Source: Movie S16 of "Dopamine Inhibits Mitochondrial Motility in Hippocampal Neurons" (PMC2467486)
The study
The authors grow hippocampal neurons from E18 rat embryos, label their mitochondria with a fluorescent protein delivered by lentivirus, film them in axons for hours, and test what dopamine, serotonin and drugs acting on dopamine receptors do to their movement.

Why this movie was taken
It is the last of four movies (S13-S16) from a sequential drug experiment on one axon segment, filmed for about four hours with short breaks for medium changes: before treatment, with bromocriptine (D2 receptor agonist), then two hours after bromocriptine was washed out and SKF38393 (D1 receptor agonist) added. This is the second of those last two hours. Mitochondria are red (mitochondria-targeted TurboRFP). Single panel, 63x objective, one frame every 10 s; the printed clock runs from 00:00:00 to 00:59:49 and restarts for this movie. Scale bar 10 µm. The drawn blue lines are not explained; they probably outline the axon segment followed.

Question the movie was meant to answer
How do mitochondria in the axon behave during the second hour after bromocriptine washout and SKF38393 addition?

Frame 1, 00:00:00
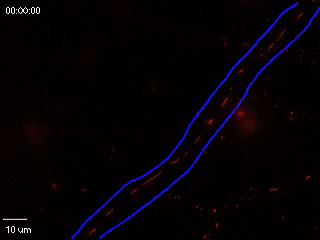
The axon segment inside the outline holds a dozen or more separate mitochondria, mostly short rods or threads a few micrometres long, lying along its axis with bare stretches between them. Matrix-targeted TurboRFP marks only these organelles, so the axon's membrane and its microtubules are unseen. Nearby mitochondria outside the outline probably belong to other neurites, and the hazy patches are probably out-of-focus material.

In axons generally, kinesin-1, coupled through Miro and TRAK adaptors, carries mitochondria away from the cell body, and dynein carries them back. Many others stay docked, for example through syntaphilin, supplying ATP and buffering calcium locally. Calcium and kinase signalling shift the balance between moving and docked organelles. Dopamine receptors could feed into this: D1 receptors classically raise cAMP, whereas D2 receptors lower it and can also act through Akt and GSK3.

This axon has already been exposed to the D2 agonist bromocriptine. By its label it has then had about an hour of the D1 agonist SKF38393 after washout, but the mitochondria here match the end of the bromocriptine movie better than either end of the movie labelled first hour, so that timing is uncertain. The elongated, unclustered mitochondria give no sign of gross fragmentation or axonal beading. A single frame cannot tell which are docked and which are in transit, or which end faces the cell body; the coming hour tests how many travel, how far and which way.

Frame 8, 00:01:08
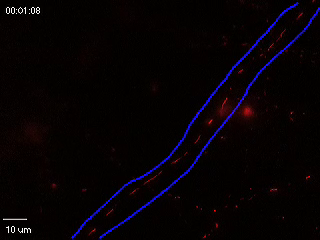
Nearly every mitochondrion in this axon is holding its place. Over 68 s the rods and threads keep their positions and spacing, and no labelled organelle visibly crosses the bare stretches between them. In axons generally, a motor-driven mitochondrion running at 0.3-1 µm/s would cover roughly 20-70 µm in this time, so these are docked or paused. Tethering to microtubules or actin, or inactive motor adaptors, could produce this. The label cannot distinguish them, and one minute is too short to attribute the stillness to SKF38393.

The one subtle change is in a rod near the middle of the segment, whose lower end bends and extends by perhaps half a micrometre while its upper end stays nearly fixed. A local motor pull on a tethered organelle could do this, although haze overlapping that end makes the extension uncertain.

The hazy patches beside the axon shift by several micrometres with no consistent path, so they are probably loose material above the focal plane rather than axonal cargo.

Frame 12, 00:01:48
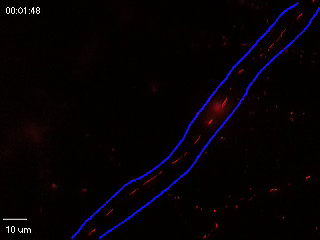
The axon's mitochondria remain stationary for another 40 s. Each rod keeps its place and the stretches between them stay empty, although an organelle driven at typical axonal speeds would have moved 12-40 µm. Sustained docking or long pauses still fit best, and fewer than two minutes of stillness still says nothing specific about D1 receptor signalling.

The rod near the middle of the segment has straightened and its lower end no longer reaches further, so the extension I described earlier was not a lasting advance. It was probably a brief flexing of a tethered organelle, or haze blurring its tip.

The brighter hazy patch does follow a path this time, drifting about 12 µm across the axon rather than along it. It passes over the middle rods without carrying or displacing them. That supports out-of-focus material in another plane, perhaps debris or part of another cell, and its speed should not be counted as mitochondrial transport.

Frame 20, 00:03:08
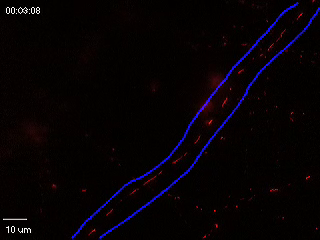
The axon's mitochondria are still anchored or paused. For another 80 s the rods and threads keep their places and lengths, and none crosses the bare stretches, though a motor-driven organelle could have covered about 24-80 µm. The middle rod again shows no net advance, so I now lean toward haze, not a motor pull, for its earlier apparent extension.

A tiny punctum just beyond that rod, probably a small mitochondrion, also holds its position. A second speck shows beside it briefly around 02:18-02:30, but it is too faint and short-lived to call transport or fission.

The haze comes from at least two bodies. One sharpens into a compact spot as it crosses the middle rod, then blurs again, and both later lie along or beyond the axon's opposite edge. I earlier described a path, but this looks more like wandering through different depths, as loose fluorescent debris in the medium would. The rod stays put throughout, so neither body appears coupled to the axon's transport machinery.

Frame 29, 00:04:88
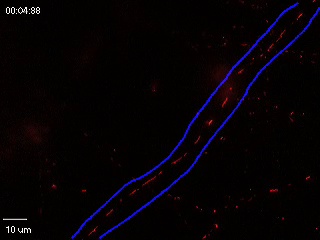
The axon is still mostly docked, but a small mitochondrion may now have entered one of its bare stretches. Over roughly 90 s (taking the clock as 04:38) the rods and threads keep their places. Partway through, however, a tiny labelled punctum appears between the short rod beyond the middle punctum and the cluster of specks further along. It then holds still for about 40 s.

A fainter speck about 3 µm closer to that short rod, seen roughly 20 s before, could be the same organelle on its way, at about 0.15 µm/s net. That would suit a brief motor-driven run ending in a pause. The link is uncertain, because a small mitochondrion drifting into focus would look similar, and I see no rod visibly splitting to release it.

The punctum beyond the middle rod brightens without moving, probably through focus and overlapping haze. One possible short run is too little evidence for D1-dependent mobilisation.

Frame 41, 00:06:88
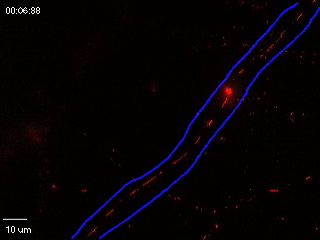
A small mitochondrion runs along this axon past its docked neighbours, the first clear transport of the recording. A faint punctum approaches the bend near the start of the interval and slows beside a rod there. From about 05:40 it then covers some 33 µm in a minute, about 0.55 µm/s, and lies at the rod just below the middle one by 06:40. It keeps to the axis and heads toward the far end throughout, as a motor walking on microtubules would carry it. Because the cell body's side is unknown, kinesin and dynein cannot be told apart.

The rods and threads it passes keep their positions and lengths, so the track is open and transport coexists with docking. The small mitochondrion in the far stretch holds still until about 06:20, then is no longer distinct beside its neighbour.

The bright spot now by the middle rod is not a swollen or newly arrived mitochondrion. It sharpens at the axon's edge, blurs, then sharpens again several micrometres away, as loose debris changing depth would. A faint speck about 4 µm beyond the middle punctum also appears late, too dim to call a mitochondrion. One runner shows that motors still work here, but not that SKF38393 set them going.

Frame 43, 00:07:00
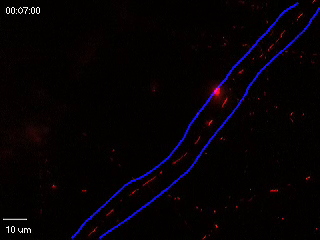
The running mitochondrion gets past the rod below the middle one during these 20 s, while the docked population stays anchored. It lies about 4 µm further toward the far end within 10 s, roughly 0.4 µm/s, so the parked rod did not block it. I lose it in the last frame, probably through faintness or glare as it nears the middle rod. The middle rod and its neighbours keep their positions and lengths.

The bright body slides about 5 µm sideways, from beyond the middle rod's end to the axon's edge. Axonal microtubules run lengthwise and would carry cargo along the axon, as the small mitochondrion just moved, so this crossing again argues for loose material outside the axon. The rod it leaves behind is neither bent nor pulled.

Its departure uncovers the small punctum beyond the rod, dim but in its former place, so that organelle was masked, not carried off. The fainter speck about 4 µm further on also holds its position, which makes a small mitochondrion more plausible, though it remains too dim to be sure. So brief an interval adds little about SKF38393.

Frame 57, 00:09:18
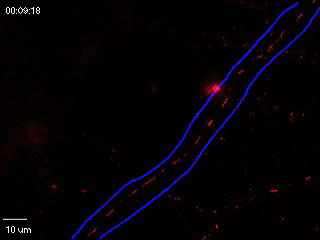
A second small mitochondrion sets off along the axon. In the stretch between the bend and the middle rods, a faint organelle has been bridging the gap between a rod and a small mitochondrion, making them look like one thread about 7 µm long. From about 07:10 it leaves, passes the next rod, and covers about 17 µm toward the far end in just over two minutes, near 0.13 µm/s. Slow, continuous progress like this suits a motor working against drag or with frequent short pauses.

Its departure explains the narrow gap that opens by 07:40. The two pieces were already separate at the start of the recording, so the gap is not fission. A small mitochondrion on the side of this pair nearer the bend shifts by about 1 µm toward it, a brief tug or loose tethering.

The faint speck beyond the middle punctum also creeps, about 1.5 µm toward the short rod, until it can no longer be told from the rod's end. The neighbouring punctum stays put, as do the main rods. Two departures in the same direction now show directed, sparse traffic past a docked majority under SKF38393.

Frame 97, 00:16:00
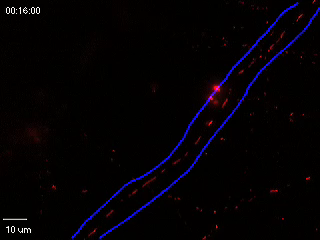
Small mitochondria keep moving toward the axon's far end while the long rods stay docked. The one already under way pauses for about 20 s below the middle rod, reaches it by about 10:40, and a faint signal emerges beyond it to reach the middle punctum by about 14:20, very probably the same organelle. A faster one starts to show near 13:00 below the middle rods and covers about 29 µm in 90 s, 0.3 µm/s. It then slows beside the short rod.

That arrival probably forms the dim mitochondrion about 4 µm long now lying between the short rod and the cluster of specks. The row of small specks seen there before is also in motion. One leaves the short rod's end at about 12:20 and creeps some 5 µm toward the cluster, while another moves about 3 µm from the cluster toward it. Opposite movements in one short stretch suggest that both motor directions operate there, though net displacement is small.

The bright body at the axon's edge resolves into a compact spot that stays put while smaller spots shift beside it. I called it loose debris, but it now looks at least temporarily stuck, perhaps as a clump of cell fragments. The neighbouring rod still does not move with it. Traffic under SKF38393 is sparse but real.

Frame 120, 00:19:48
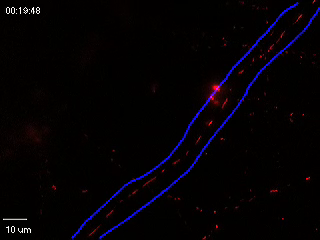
The dim mitochondrion in the axon's far stretch was a passing organelle, and traffic now carries on toward the far end. The thread breaks into small puncta within a minute, and from about 17:20 a faint organelle passes through the cluster and alongside the threads beyond. It covers roughly 19 µm in 80 s, about 0.24 µm/s, and reaches the last rod at that end by about 19:10. This is probably the same mitochondrion restarting after a pause, although the crowded cluster hides the hand-over.

The rods it passes keep their places, so moving and docked mitochondria share the same microtubule track. At the other end of the segment, beyond the bend, the last rod lengthens by nearly 2 µm toward its neighbour without its body advancing. A tubule drawn out by motor pull would do this.

Nearer the bend, a short thread becomes a compact spot over the first minute. It may have rounded up or tilted. A faint speck also leaves the short rod's end during the last minute or so. Most docked mitochondria remain unmoved for nearly four minutes, but stop-and-go transport is plainly present under SKF38393.

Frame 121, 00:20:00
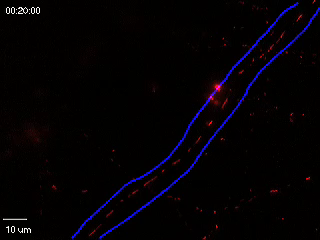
The axon's mitochondria stay docked or paused over these 10 s. The rods and threads on both sides of the bend keep their places, although a steadily driven organelle could have covered about 3-10 µm, enough to stand out against this fixed pattern. The rounded spot near the bend has not stretched back into a thread.

In the far stretch, where the dim mitochondrion paused, the puncta near the cluster hold position. One looks brighter, but the whole picture is refreshed at this frame, so that change need not be biological. The faint speck between the short rod and the nearest punctum is more credible, because it had begun to separate from the rod over the previous minute. It is probably a small mitochondrion creeping toward the cluster.

The bright body at the axon's edge shifts by less than about 1 µm while the smaller spot beside it stays put, which fits a loosely attached clump better than axonal cargo. So short an interval tells us nothing new about SKF38393.

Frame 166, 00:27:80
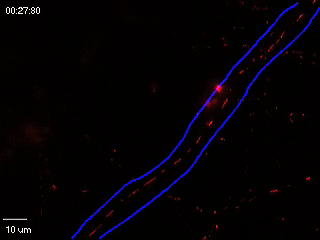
The axon sends at least two more small mitochondria toward its far end, past a docked population that does not stir. At about 22:50 a faint organelle leaves the far cluster and passes the threads beyond it, covering about 25 µm in 90 s, near 0.3 µm/s, to the last rod. A second one starts from the cluster's near side at about 23:10 and advances roughly 12 µm over the next 70 s before it blends with a thread. Two departures within half a minute could reflect a local calcium or energy signal releasing docked organelles, or simply chance.

The rods and threads on both sides of the bend keep their order and spacing for the whole seven and a half minutes. A faint speck also separates from the short rod's end at about 22:00 and settles about 3 µm from the rod's centre, probably a small mitochondrion that has moved out and docked again.

At the axon's edge, the compact body stays attached while the smaller spots beside it shift by about 3 µm by about 24 minutes, then blur. The neighbouring rod does not follow, so these are probably loose fragments. Transport under SKF38393 is intermittent, and this movie alone cannot show what the drug contributes.

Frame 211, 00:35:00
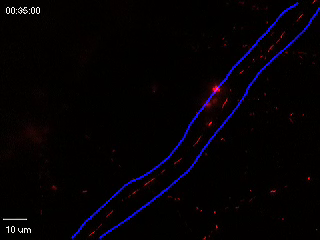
A short mitochondrion in the axon closes the gap to its neighbour, the main movement in an otherwise docked interval. Between the bend and the middle rods, a short rod and a small mitochondrion about 3 µm away hold their positions for almost six minutes. At about 34:10 the small one brightens at the end facing the rod, and over the next 50 s it advances in steps of a micrometre or less, trailing a thin tail, until the two form one continuous body. A short motor-driven pull ending in contact fits best, and because the approach is visible, the rod did not simply stretch to meet it. The pair may fuse through mitofusins and OPA1, but matrix TurboRFP cannot separate fusion from end-to-end contact.

The other rods and threads keep their order and spacing over these seven minutes, and no small organelle visibly traverses the segment, so the runs seen in earlier minutes come in bursts with quiet spells between. The bright body at the axon's edge shifts by only about 1 µm, still like a loosely stuck clump. A single hop is local rearrangement and says little about SKF38393.

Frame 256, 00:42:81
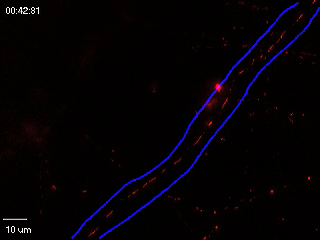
A faint small mitochondrion travels more than a third of this axon segment while the docked population stays put. It leaves a small mitochondrion above the bend at about 37:10 and reaches the far stretch, just past the short rod, by about 40:50, roughly 57 µm at 0.26 µm/s. It is dim and broken where it passes other rods, so I infer one organelle from its steady path. Like every earlier long run, it heads toward the far end.

The rod that was joined by its small neighbour shortens back to nearly its former length by about 36:00, yet its total TurboRFP signal is about 30% higher, close to what the small mitochondrion carried. The neighbour was therefore taken up or overlaid, which favours fusion without proving it.

The last rod beyond the bend, earlier drawn out, retracts its thin end by about 2.5 µm. In the thread group near the bend a gap becomes clearer, but a dimming connection could also open it, so I cannot call it fission. The faint speck between the middle punctum and the short rod stays still. The bright body pivots by about 1.5 µm without moving the adjacent rod. Directed but sparse traffic continues under SKF38393.

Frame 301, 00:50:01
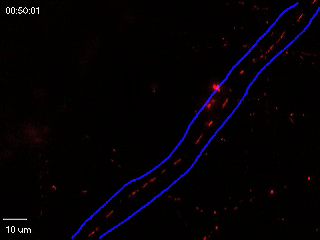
The axon keeps most of its mitochondria docked for about seven more minutes, while one small mitochondrion shuttles in the far stretch. From about 47:10 it leaves the edge of the far cluster, moves about 4 µm to the tip of the short rod in a minute, waits some 10-20 s, then runs back past its starting point by about 49:00. A reversal at a mitochondrial contact suits opposed kinesin and dynein activity on one organelle, and the contact may have been a brief touch without lasting fusion.

The short rod beyond the middle punctum shortens into a compact, brighter body between roughly 46 and 49 minutes, without leaving its site. It may have contracted or rounded up, or one end may have tilted toward the focal plane. The shuttling organelle came from the cluster, so it is not a fragment of this rod.

Near the bend, the thread group ends as separate pieces, but its gaps close and reopen along the way, which suggests thin connections or end-to-end neighbours near the detection limit rather than lasting division. The hazy bodies beside the clump sharpen into spots without moving the adjacent rod, consistent with fragments outside the axon settling into focus. I see no long run in this interval.

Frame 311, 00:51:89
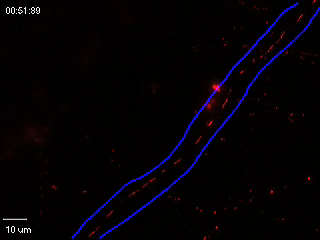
The axon's mitochondria stay docked for another 100 s or so (reading the clock as 51:39). Every rod keeps its place and I see no clear run across the bare stretches. One rod does remodel: two places below the middle rod, a mitochondrion extends a thin tip of about 1.5 µm toward the far end, which is gone by about 51:00, when a faint speck lies just beyond it. A small piece may have been pulled off, or the tip may have retracted.

In the last 20 s, rods and threads on both sides of the bend look thinner and crisper together, while the fragments beside the middle rod blur. A small focus shift explains this better than mitochondria constricting in unison, and it supports the fragments lying at a different depth.

The sharper view shows a faint tail reaching from the middle punctum toward the middle rod. The punctum, which I treated as a separate small mitochondrion, may be the thicker end of a thin tubule, although a passing organelle is also possible, since small ones have gone this way before. The short rod beyond it now looks slimmer, with a speck off its far end, so its earlier compaction may have been partly focus. This interval adds no long-range transport under SKF38393.

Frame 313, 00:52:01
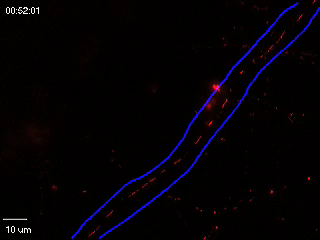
The axon's mitochondria stay docked or paused over these 20 s. The rods and threads keep their order and spacing, and none crosses the bare stretches, although a steadily driven organelle could have covered about 6-20 µm.

The faint tail between the middle punctum and the middle rod has gone, while the punctum stays exactly where it was. My suggestion that the punctum is the thick end of a tubule is therefore weaker, and a separate small docked mitochondrion is again the simpler reading. The whole picture is refreshed at this frame, so a faint structure can vanish here without having just moved, and the same applies to the lost speck off the short rod's far end.

The same refresh brings out a small punctum about 2 µm below the middle rod's lower end, probably a small mitochondrion that had been too faint to resolve. The middle rod looks slightly kinked between unmoved ends, at most a small flexing of an anchored organelle. None of this is transport under SKF38393.

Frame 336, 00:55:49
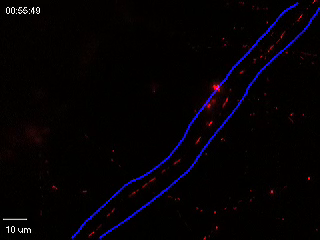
A small mitochondrion moves along the axon from the rod below toward the middle rod, while the docked mitochondria hold their order on both sides of the bend. The lower rod first extends a thin tip of about 1 µm. At about 53:50 a punctum lies free just beyond it, and within 20-30 s it is about 2.5 µm further on, close to 0.1 µm/s. A faint brightening then passes up along the middle rod and reaches its upper end by about 55:40. The likeliest sequence is that a piece left the lower rod and travelled beside or onto the middle one, though I cannot see the scission itself.

This also explains why the middle rod ends brighter at its upper end: a visitor lying over it, more than a tilt of the rod. Several rods look thicker while the fragments beside the clump sharpen into spots, the reverse of the earlier change, so a focus shift probably contributes. The punctum already present near the rod's lower end closes up by about 1 µm in the first part of the interval.

The puncta in the far cluster stay put apart from a shift of about 1 µm in one. Transport under SKF38393 is short and slow here, but directed the same way as the earlier runs.

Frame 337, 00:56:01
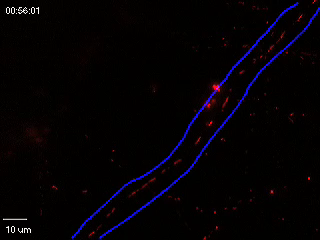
The axon's mitochondria remain docked or paused over these 10 s. The other rods and threads and the far cluster puncta hold position, although a steadily driven organelle could have covered about 3-10 µm.

A small punctum is now distinct just off the middle rod's lower end. It probably did not arrive in this step: a small punctum lay at nearly the same site a few minutes before, and the whole picture is refreshed at this frame, which brings faint, stationary structures back at once. The faint speck about 2 µm further from the rod disappears with the same refresh, so the pair gives no reliable speed. A small mitochondrion docked close to the rod's end fits best, and the rod has not shortened as a released fragment would require.

The middle rod's brightness also evens out along its length, which may likewise be the refresh. The small mitochondrion that seemed to travel up this rod is not separately visible, so it is probably still lying along the rod. Nothing in this short step bears on SKF38393.

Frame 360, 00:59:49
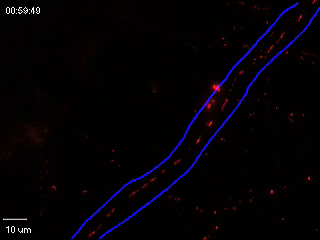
The axon ends the hour with most mitochondria still docked, but a small mitochondrion is still advancing in its middle stretch. A faint extension passes the middle rod's upper end and the middle punctum brightens at about 56:50. By about 57:50 a separate speck lies about 2.5 µm beyond the punctum, and it creeps on toward the short rod. In the last 40 s it becomes part of a faint, broken thread about 4-5 µm long. Most probably this is the organelle that reached the middle rod a few minutes before, now moving slowly past it, although a tubule drawn out beyond the punctum would look similar.

At the middle rod's lower end, the gap to the neighbouring punctum closes by about 57 minutes, and the rod reaches its site as a curved thread that persists to the end. The rod may have extended to meet a small mitochondrion, with contact or fusion, or the two were always one thin tubule.

Over this hour in SKF38393, long mitochondria stay parked while small ones pass them in occasional directed runs. Whether the drug, the washout or neither sets this level needs the companion movies and more axons.

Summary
Axonal mitochondria either ride microtubule motors or dock, supplying ATP and buffering calcium locally. This axon does both at once. The main rods keep their order and spacing from 00:00 to 59:49, while small, faint mitochondria pass them in occasional directed runs.

The clearest runs are at 05:40-06:50 (about 0.55 µm/s), from 07:10 to the middle rod by 10:40 (about 0.15 µm/s), at 13:00-14:30 past the short rod (0.3 µm/s) with a probable continuation at 17:20-19:10, at 22:50-24:20 (two organelles), and at 37:10-40:50 (about 57 µm, very faint). A slower one moves from about 53:50 to the end. All of these head toward the far end. Movement the other way is limited to a few micrometres near the far cluster, as at about 12-14 and 47-49 minutes.

Between 34:10 and 36:10 a small mitochondrion is drawn into a neighbouring rod. The bright bodies that wander early and settle at the axon's edge are probably debris, since the rods do not move with them.

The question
During this hour most mitochondrial mass in the axon is stationary, but transport has not stopped: about half a dozen small mitochondria move 12-57 µm at 0.15-0.55 µm/s, with pauses. Counts are minimum values, because the runners are close to the detection limit and the compressed picture hides some faint ones.

The placing of this hour is uncertain. Its opening matches the end of the bromocriptine movie (S14), and its close, with the stuck clump and the same stage position, matches the opening of S15, labelled first hour. This recording therefore probably precedes S15 and may be the first hour after washout. In the companion movies the same axon shows many runs before treatment, with some the other way, and few under bromocriptine; it shows some here and several in S15. That order would suit partial recovery of transport after bromocriptine. It is one axon with unequal image quality, and washout, SKF38393 and time change together, so the cause is open. More axons, washout alone and a vehicle control are needed.

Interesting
Small mitochondria do the travelling. The runners are puncta or short faint threads, while rods of several micrometres stay put. Small organelles may have fewer anchors, or may be pieces released from docked ones: at 53:50 a punctum lies just off a rod that had extended a thin tip. Confidence that small ones move is high, and that they are released pieces low. Photoactivating matrix label in one docked rod, with and without Drp1 inhibition, would test this.

The joined pair probably fused. After contact, the rod's signal at about 36-37 minutes is some 30% higher, close to what the small partner carried, and the rod stays nearly its former length. Overlap is not excluded. Confidence is moderate. Photoactivated matrix label spreading from one partner to the other would settle it.

Long runs share one direction. Either kinesin- or dynein-driven traffic dominates, but the cell body's side is unknown. Confidence in the bias is fairly high for this hour only. Marking the initial segment would identify the direction, and syntaphilin knockdown would show whether docked rods can join it.

